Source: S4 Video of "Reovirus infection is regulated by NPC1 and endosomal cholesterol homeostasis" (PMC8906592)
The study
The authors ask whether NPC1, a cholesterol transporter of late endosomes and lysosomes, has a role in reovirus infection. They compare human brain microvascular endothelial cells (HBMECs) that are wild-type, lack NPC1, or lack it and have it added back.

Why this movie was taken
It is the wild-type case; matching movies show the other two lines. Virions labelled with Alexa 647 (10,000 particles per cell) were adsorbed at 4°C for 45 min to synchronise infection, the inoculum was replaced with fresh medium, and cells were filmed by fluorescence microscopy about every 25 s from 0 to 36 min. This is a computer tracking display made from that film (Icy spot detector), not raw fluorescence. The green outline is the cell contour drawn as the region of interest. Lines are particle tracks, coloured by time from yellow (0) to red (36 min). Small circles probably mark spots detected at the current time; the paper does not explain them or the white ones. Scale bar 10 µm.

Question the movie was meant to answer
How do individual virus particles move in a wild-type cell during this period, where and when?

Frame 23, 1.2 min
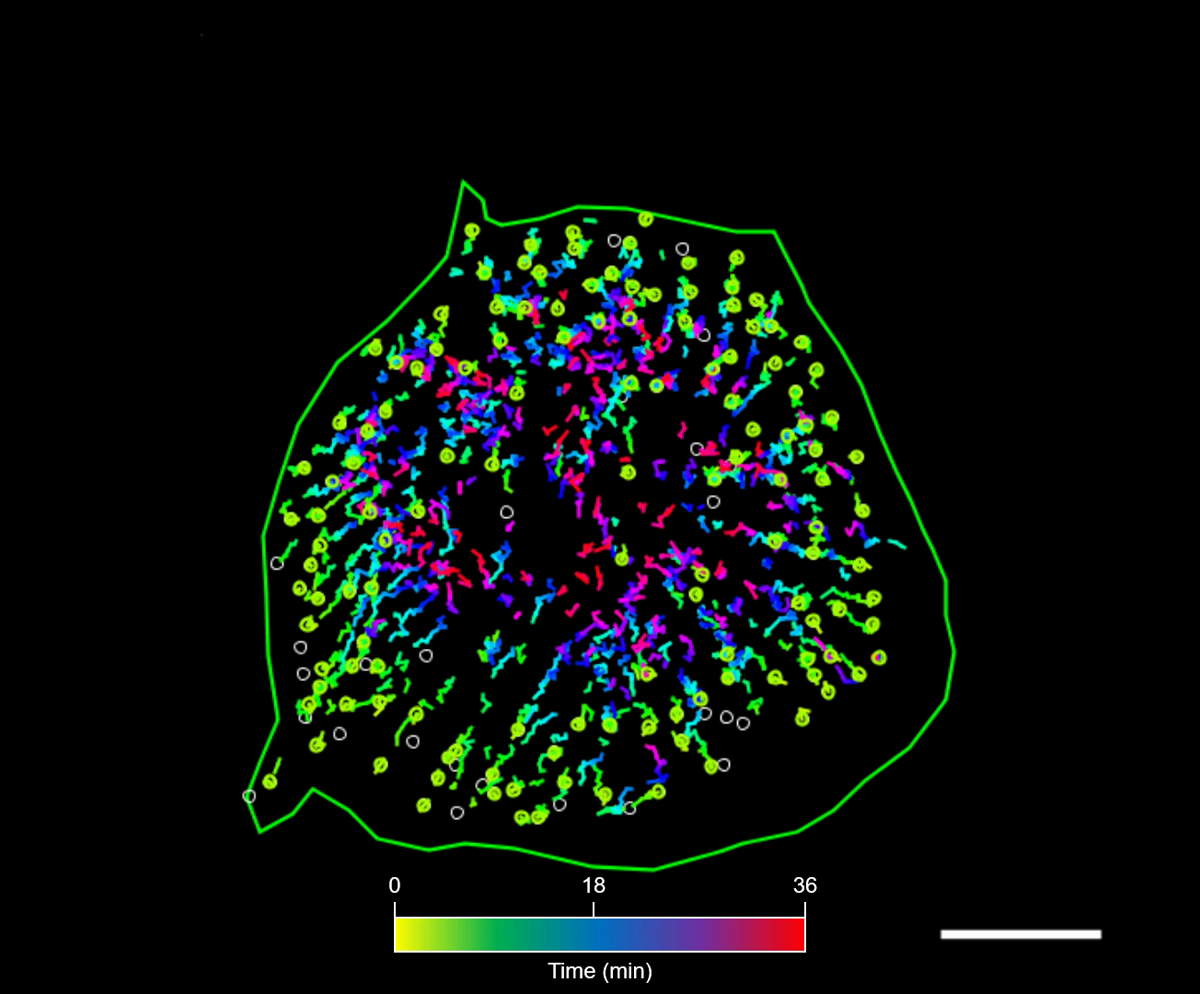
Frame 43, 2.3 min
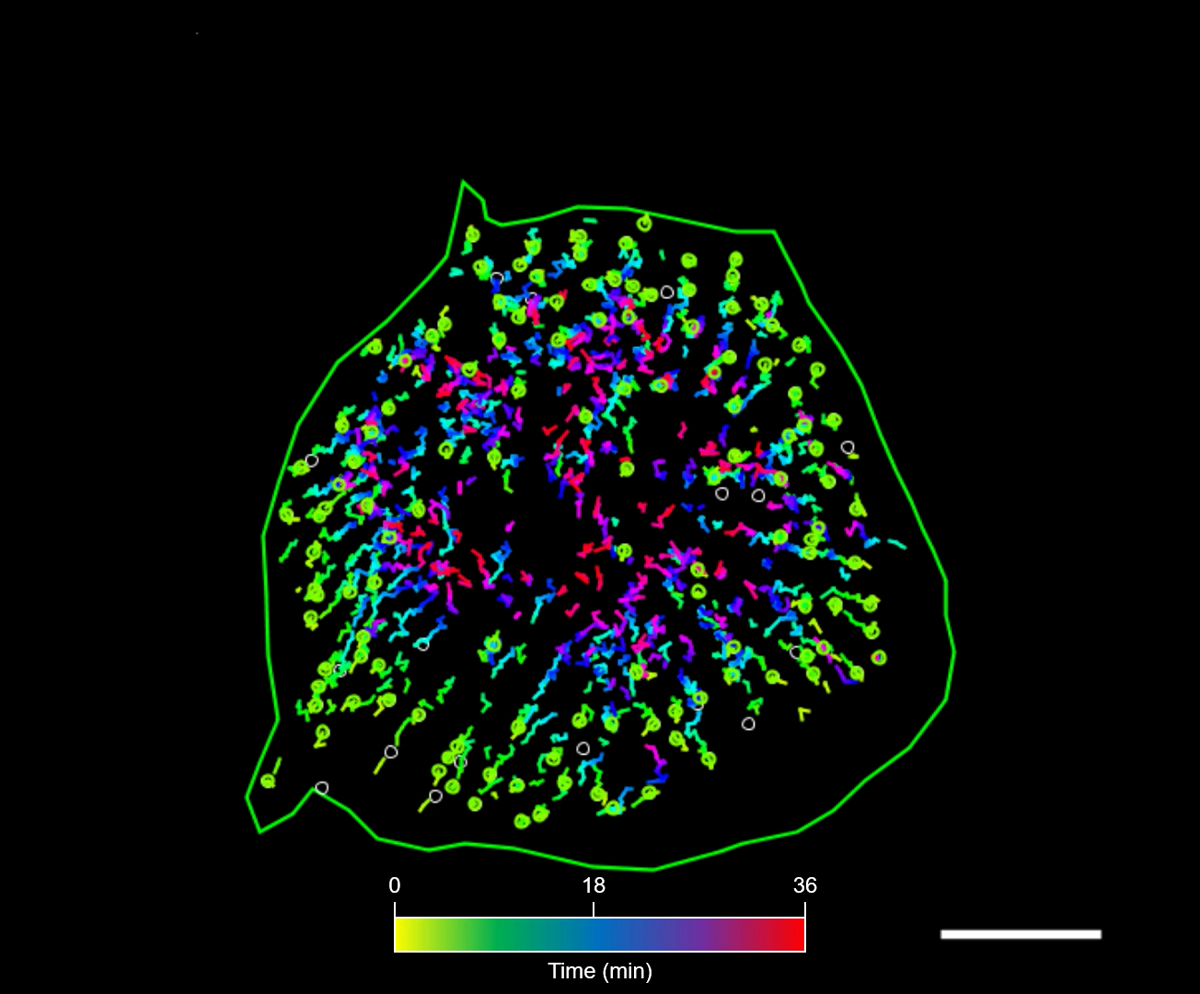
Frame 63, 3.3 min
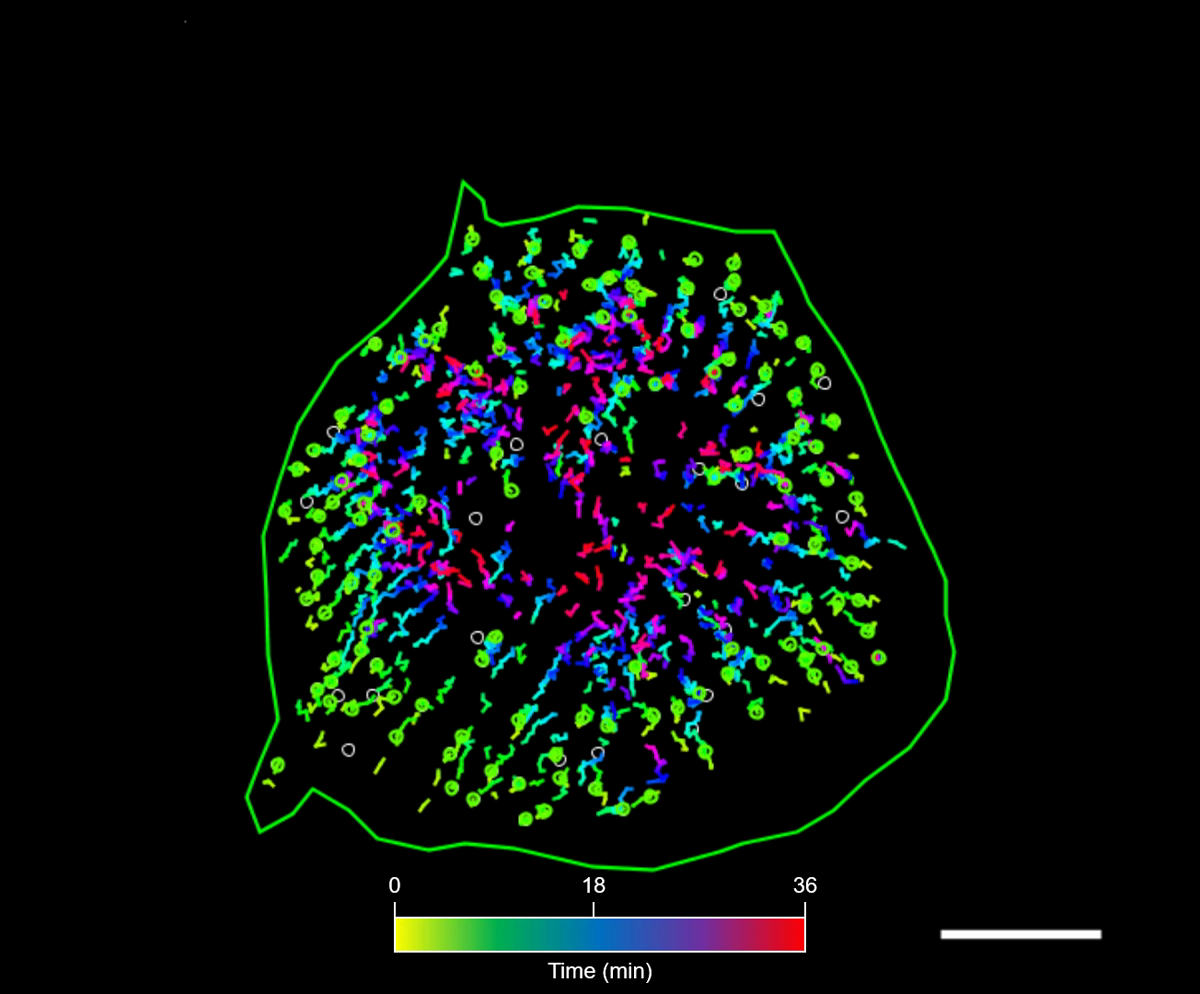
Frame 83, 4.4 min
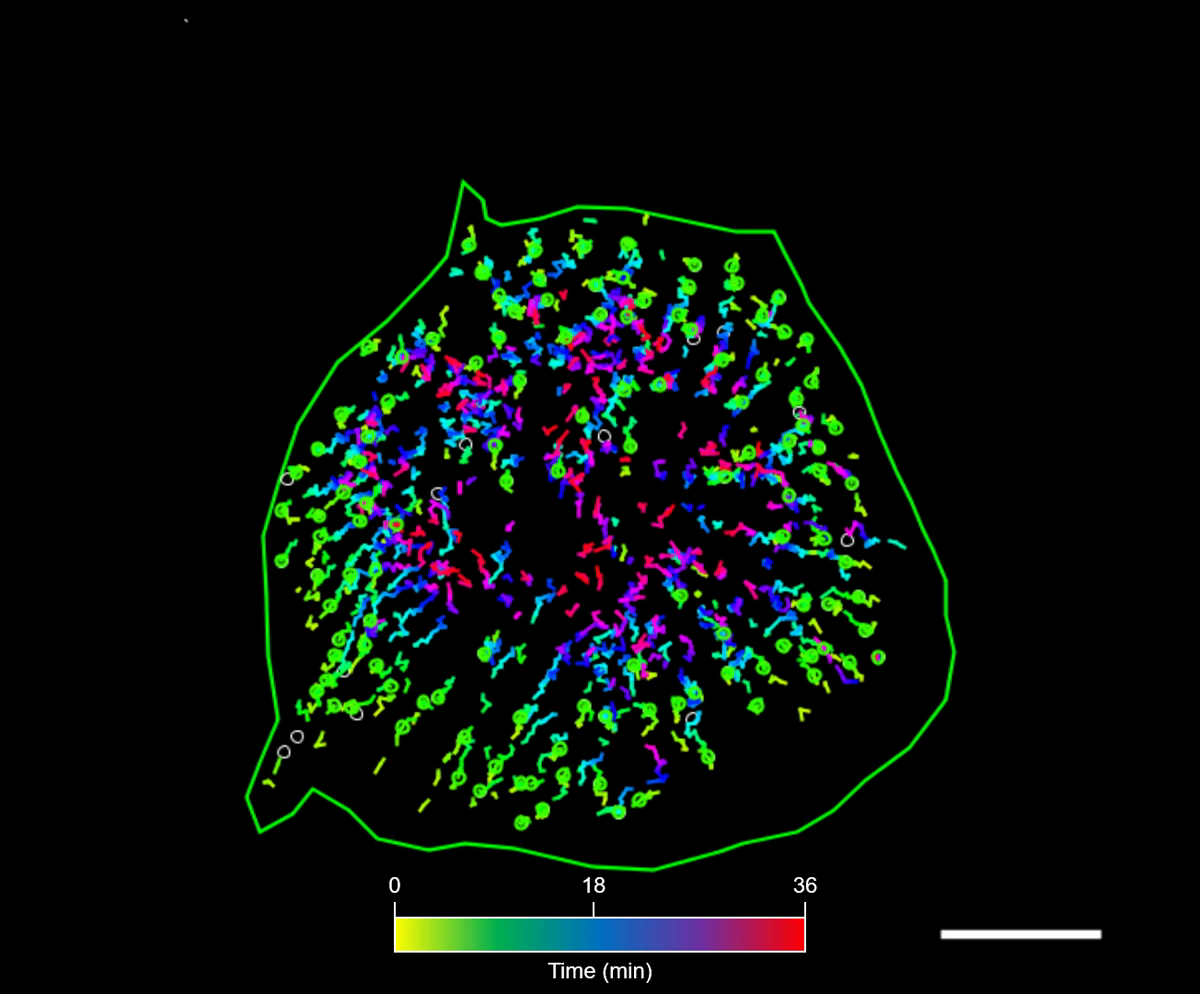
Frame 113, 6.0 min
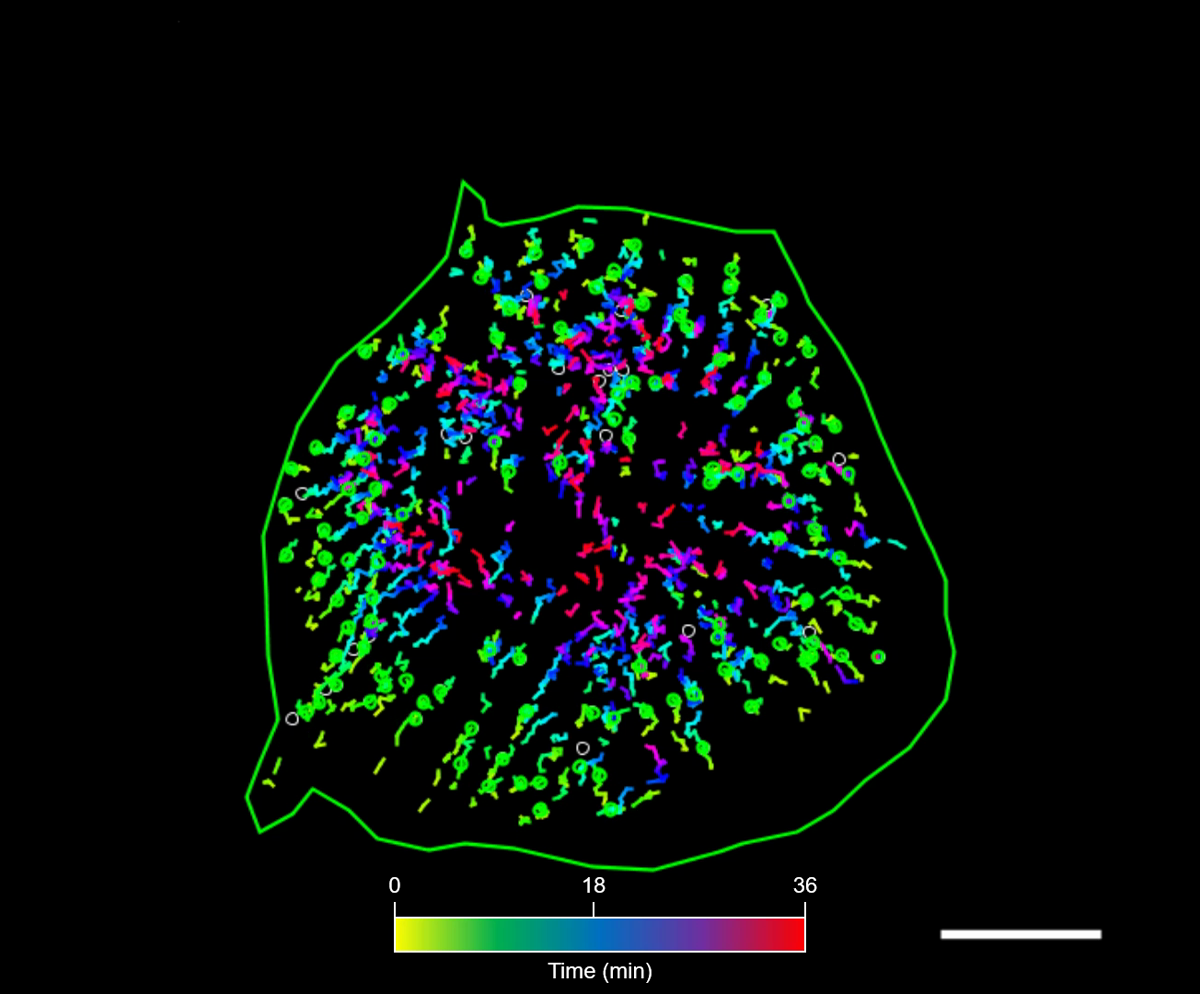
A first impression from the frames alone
Contraction of the cell, sector by sector, seems to carry the virus inward before much transport within the cell. Seen: long, nearly parallel radial tracks fill the lower-left and lower sectors early, while virus along the upper margin mostly jitters until about 17 min. By 23.5 min virus forms a belt. According to the notes, brightfield of the same cell (S1 Video) shows the cytoplasm receding in the same order, from about 1,200 to 480 µm². Virus drift stays mostly below 20 nm/s, and virus keeps its place relative to the body's rim until about 27 min. Inference: most of what a centripetal track display suggests is endosomal trafficking may be movement of the cell itself. The drawn outline never changes, so it hides this. It matters because the wild-type, NPC1-deficient and add-back lines are compared with this kind of display, and lines that contract differently could look different without any change in endosomes.

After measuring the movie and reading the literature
Virus moves inward as the cell body shrinks
In the one wild-type cell filmed, virus moved inward while the cell's granular body shrank and on average kept its place near that body's edge for about 28 minutes, but local tests did not show that the cell's contents carried it, and virus in the two comparison cells gathered beside the nucleus instead.

Start with what went against the idea. If the cell's contents carry virus inward, subtracting local cytoplasm movement should remove most of the drift. It did not: about 70% remained when brightfield patches were used and when refractile droplets were used (112 pairs), and residual scatter exceeded raw scatter in both. Those tests are weak, because patches include still background and droplets lie inside the virus belt, but carriage is not shown.

What is seen, in 1 of 1 wild-type cells, is shared shrinkage. Main-movie spots match S1 Video (91%). The granular body falls from about 1330 to 690 square micrometres by 27-28 min (threshold-dependent), with much of the fall across a gap and focus step near 10 min. The lower-left and lower edge recedes from 20.8 to 12.6 micrometres by 10 min and virus there from 17.5 to 12.1; the upper side moves later and less, though earlier than the first reader said. Sector slopes correlate at 0.81 over eight sectors, but only 0.30 block by block. Median virus depth stays 1.3-2.9 micrometres to 28 min, and equal scaling predicts a final radius of 11.6 against 11.9 (my arithmetic). Average texture flow, 0.11-0.15 micrometres per minute, is close to virus at 0.10-0.17, but the flow method recovered an imposed shift only partly. On the left, virus moved in relative to the edge.

Contraction needs narrowing. Ruffles remain active beyond the body on upper and right sides at 20-28 min, and Fig 3B draws a wide membrane at 24 min. The organelle-rich body withdraws; only the lower-left margin looks abandoned.

The generalisation fails in 0 of 2 other cells. Signal within 6 micrometres of its final centre reaches 0.94 (knockout) and 0.79 (add-back) by 36 min, against 0.09 in wild type. The knockout's first rise, 3.8-7.8 min, came with texture flow of -0.10 to 0.03, though flow of 0.05-0.11 followed. Add-back resembles knockout, so nothing here concerns NPC1, and one cell per line says nothing about lines.

The paper reports perinuclear recruitment with comparable kinetics and does not mention shrinkage in the passages read; Fig 3B shows it uncommented. HPV-16 dragged by actin flow is the nearest opened precedent. What is left as new is an uncorrected confound in one displayed cell. Why the body shrank (rewarming, light, virus dose, spontaneous rounding) is untested; mock-infected cells and myosin inhibition would decide.

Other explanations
1. Transport of virus vesicles through the cytoplasm, coincident with shrinkage. For: local residuals of about 70%; virus closes on droplets; left-side virus moves in relative to the edge; depth increases after 28 min. Against: steady median depth, sector order, slow drift, only 0.00-0.09 of above-threshold signal within 6 um of the final centre. Likelihood 0.3 as main cause to 28 min.
2. Surface or cortical virus carried by actin flow. For: virus stays near the rim. Against: no inside/outside label, so untested. 0.15.
3. Artefact of focus, drift or threshold. Against: trends continue within blocks and outer fibres stay still. For: large area step at the 10 min gap. 0.1.
4. All organelles, virus vesicles included, drawn in by motors. Overlaps with the best explanation and with rival 1; not separable without drugs.
5. Cell shrinkage explains the displays of all three lines: 0 of 2 other cells support it. Knockout signal within 6 um of final centre 0.03 -> 0.38 between 3.8 and 7.8 min and 0.94 at 36; add-back 0.00 -> 0.57 at 24 and 0.79 at 36. Texture flow was -0.10 to 0.03 um/min in the knockout blocks starting at 2.3 and 4.6 min, though 0.05-0.11 in the block starting at 7.1; mostly outward or zero in add-back, -0.11 to 0.06. The knockout body also looks smaller late, unmeasured because its mask failed.

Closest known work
PMC2518865 (opened in passages): HPV-16 on HeLa cells is dragged to the cell body by actin retrograde flow along filopodia and retraction fibres; blebbistatin stops it. Same: cell mechanics move virus inward. Differs: surface protrusions, causally tested. Left as new here: an uncorrected body shrinkage, 1 cell, in a published entry-tracking display, cause untested.
PMC535927 (not opened, abstract only): corrects particle tracks for cell movement and deformation; the confound is known.
PMC6256031 (queried by keyword, no passage matched; abstract only): single aquareovirus tracking.
PMC5923460 (not opened, abstract only): review of virus tracking and cytoskeleton.

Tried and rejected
Local patch matching: against carriage in S1; only 9 and 54 steps accepted in S2 and S3. Droplet pairing: against full carriage; few droplets after the focus step at 10 min. Edge by ray: pulled outward by ruffles. Texture masks for knockout and add-back failed; their areas are not quoted. Bootstrap of the share explained returned no output, so no interval is given. Missing-module and memory errors; the outline test was rerun in a check. No calls remained for a further test.

